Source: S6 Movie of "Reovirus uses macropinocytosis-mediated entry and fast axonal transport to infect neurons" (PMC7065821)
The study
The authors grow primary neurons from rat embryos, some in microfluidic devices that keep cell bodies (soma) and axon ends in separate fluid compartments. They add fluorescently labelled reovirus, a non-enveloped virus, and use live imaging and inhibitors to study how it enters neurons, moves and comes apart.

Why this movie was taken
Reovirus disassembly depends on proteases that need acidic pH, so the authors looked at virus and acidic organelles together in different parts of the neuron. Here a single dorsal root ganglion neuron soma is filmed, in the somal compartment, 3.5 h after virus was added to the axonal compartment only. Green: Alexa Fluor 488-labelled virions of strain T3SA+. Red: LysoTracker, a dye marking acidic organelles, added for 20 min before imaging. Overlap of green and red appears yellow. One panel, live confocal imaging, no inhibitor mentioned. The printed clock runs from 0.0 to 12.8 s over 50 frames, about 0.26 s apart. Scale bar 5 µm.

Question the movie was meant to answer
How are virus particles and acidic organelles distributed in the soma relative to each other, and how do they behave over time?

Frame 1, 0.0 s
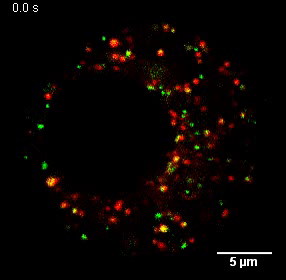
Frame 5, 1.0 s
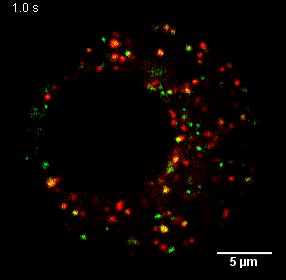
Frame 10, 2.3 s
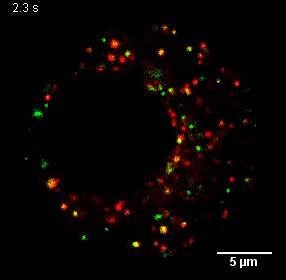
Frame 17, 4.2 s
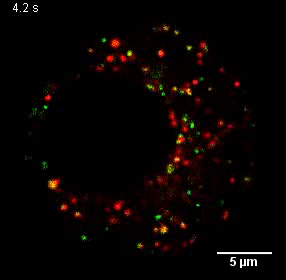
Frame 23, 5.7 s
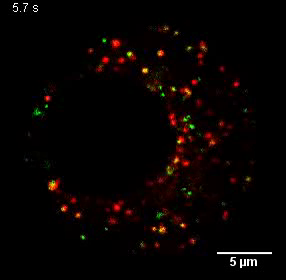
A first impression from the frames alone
Acid-free virus makes a long out-and-back tour inside the soma after retrograde arrival. Seen (tracked in the notes): one LysoTracker-free carrier travels about 8 µm in under 5 s, outward and parallel to the cell edge and then inward, at up to about 2 µm/s, passing an acidic organelle without delivery. Inference: the carrier may switch motors or tracks on mixed-polarity microtubules. Virus from the axon may search the soma, or be sorted for recycling or onward transport, before acidification. Rarity of such runs limits confidence.

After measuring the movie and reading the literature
Virus-carrying vesicle loops through the nerve-cell body
In one nerve-cell body that virus reached through its axon, one virus-carrying spot with no detectable acid dye swept about 9 µm round a smooth half-loop, towards the cell edge and back, in under 5 seconds, a kind of run already known for another cargo that enters the cell body the same way.

The cause of this movement cannot be tested here: no microtubule, motor or endosome marker was used, and no other soma movie exists. The movement itself is real, but it is one carrier in one cell.

A green, virus-labelled spot can be followed in every frame from 1 to 19. It moves away from the nucleus, runs along the cell edge and curves back inward. The path is 8.8 µm but ends only 3.7 µm from its start, in 4.7 s, within 0.1 µm of a circle of radius 2.1 µm. Chance linking is excluded: 18 of the 19 positions are brightest in their own frame, and the chain of 18 moving spots in true frame order compares with at most 8 in 500 shuffles. A looser chain test that included crowded static spots was uninformative.

The weak point is the crossing of a dim resident spot at frames 12-13. The carrier then dims for several frames and recovers, and the resident is somewhat brighter just after than just before. The moving leg is still real, but identity across it is probable, not proven. After frame 19 identity is lost.

"Acid-free" means no LysoTracker beyond colour bleed: red is 0.26 of green, as in static pure-green spots and far below yellow ones. Mild acidity is possible. The carrier passes an acidic organelle at about 0.5 µm, centre to centre; contact is not shown.

The simplest reading is a run along curved microtubules. A half-loop needs no motor reversal, and the speed is within the axonal range. The speed rises from 1.2 to just over 2 µm/s (p = 0.016-0.018), which keeps a motor or track change open, but the rise precedes the inward turn. Search, recycling or sorting is conjecture. Only this carrier spans over 2 µm among 65 green tracks, and looser tracking gives no sign that low-red spots run more often than redder ones (8/43 against 21/147).

The paper does not describe or plot it: its soma data are snapshots scored for colocalisation, and Figs 3, 7, 8 and S2 show no motion inside a DRG soma. It already reports that most soma virus is LysoTracker-negative.

The behaviour is known for another cargo. BDNF dots entering DRG cell bodies from axons in such devices were mostly still, with 10 of 195 making fast curvilinear runs; in other sensory somata they meander up to 22 µm without net direction. What is left as new is one viral carrier doing so without detectable acid dye.

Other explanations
1. Motor or track switch (first reader): for, the speed step (p = 0.016-0.018, 1 event); against, no pause, kink or back-step there, and it does not coincide with the inward turn. About 20%.
2. Two carriers joined at the resident spot: for, dimming at the crossing and the resident somewhat brighter just after than just before; against, the resident never takes on the carrier's brightness, and the dim leg is locked to its own frame order (p = 0.00005), though that shows movement, not identity. About 10%. Frames 1-12 (out and along the edge) stand regardless.
3. Mildly acidic carrier below detection, or red offset by channel delay: red matches pure-green spots and no offset red is seen. About 15% for mild acidity; compatible with the best reading.
4. Search, recycling or onward sorting: no surface, Rab or fate marker, 1 event. Under 5%.
5. Chance linking, drift or compression ghost: rejected by the strict frame-order tests and still neighbours; under 2%.

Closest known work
Nearest: PMC9008462 (opened). BDNF quantum dots given to DRG axons in microfluidic devices; 10 of 195 in cell bodies made fast curvilinear runs with pauses; net speed 1.10 µm/s; maximum displacement 2.3-8.0 µm. Same cell type, device, arrival route, motion and rarity. Different: cargo is BDNF, and no acidity marker in the passages read. Left as new: one virus carrier doing this without detectable LysoTracker.
PMC3986401 (opened): BDNF-TrkB in sensory neuron somata, no net direction, meandering runs of 20-22 µm in 35 s, and recycling runs from deep in the soma; cargo added to the dish, not only to axons.
PMC5811214 (opened): axon-derived TrkA bodies evade lysosome fusion in the soma; no looping runs in the passages read.
PMC5856830 (opened): axon-derived TrkA endosomes change direction in dendrites; Rab7 and Rab11 populations.
PMC6256031 (opened): aquareovirus tracked in fish cells, inward along microtubules; non-neuronal.
PMC2900298 (abstract only): HSV capsids bind both plus- and minus-end motors.

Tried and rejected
Automatic linking split this track at the dim frames, so its spans were not used as path length. A permissive chain test with all spots was uninformative and was replaced by two tests on transient signal; both results are reported. Displaced-red test: negative. Acid-free spots run more than acidic ones: no support, 8/43 against 21/147. Speed step as proof of motor switching: rejected; small sample, found after the fact, not at the inward turn. Failed delivery at the red organelle: rejected, one projected pass at 0.5 µm does not show contact. Following the carrier after frame 19: identity lost. First nucleus mask was wrong and was replaced by a circle fit.

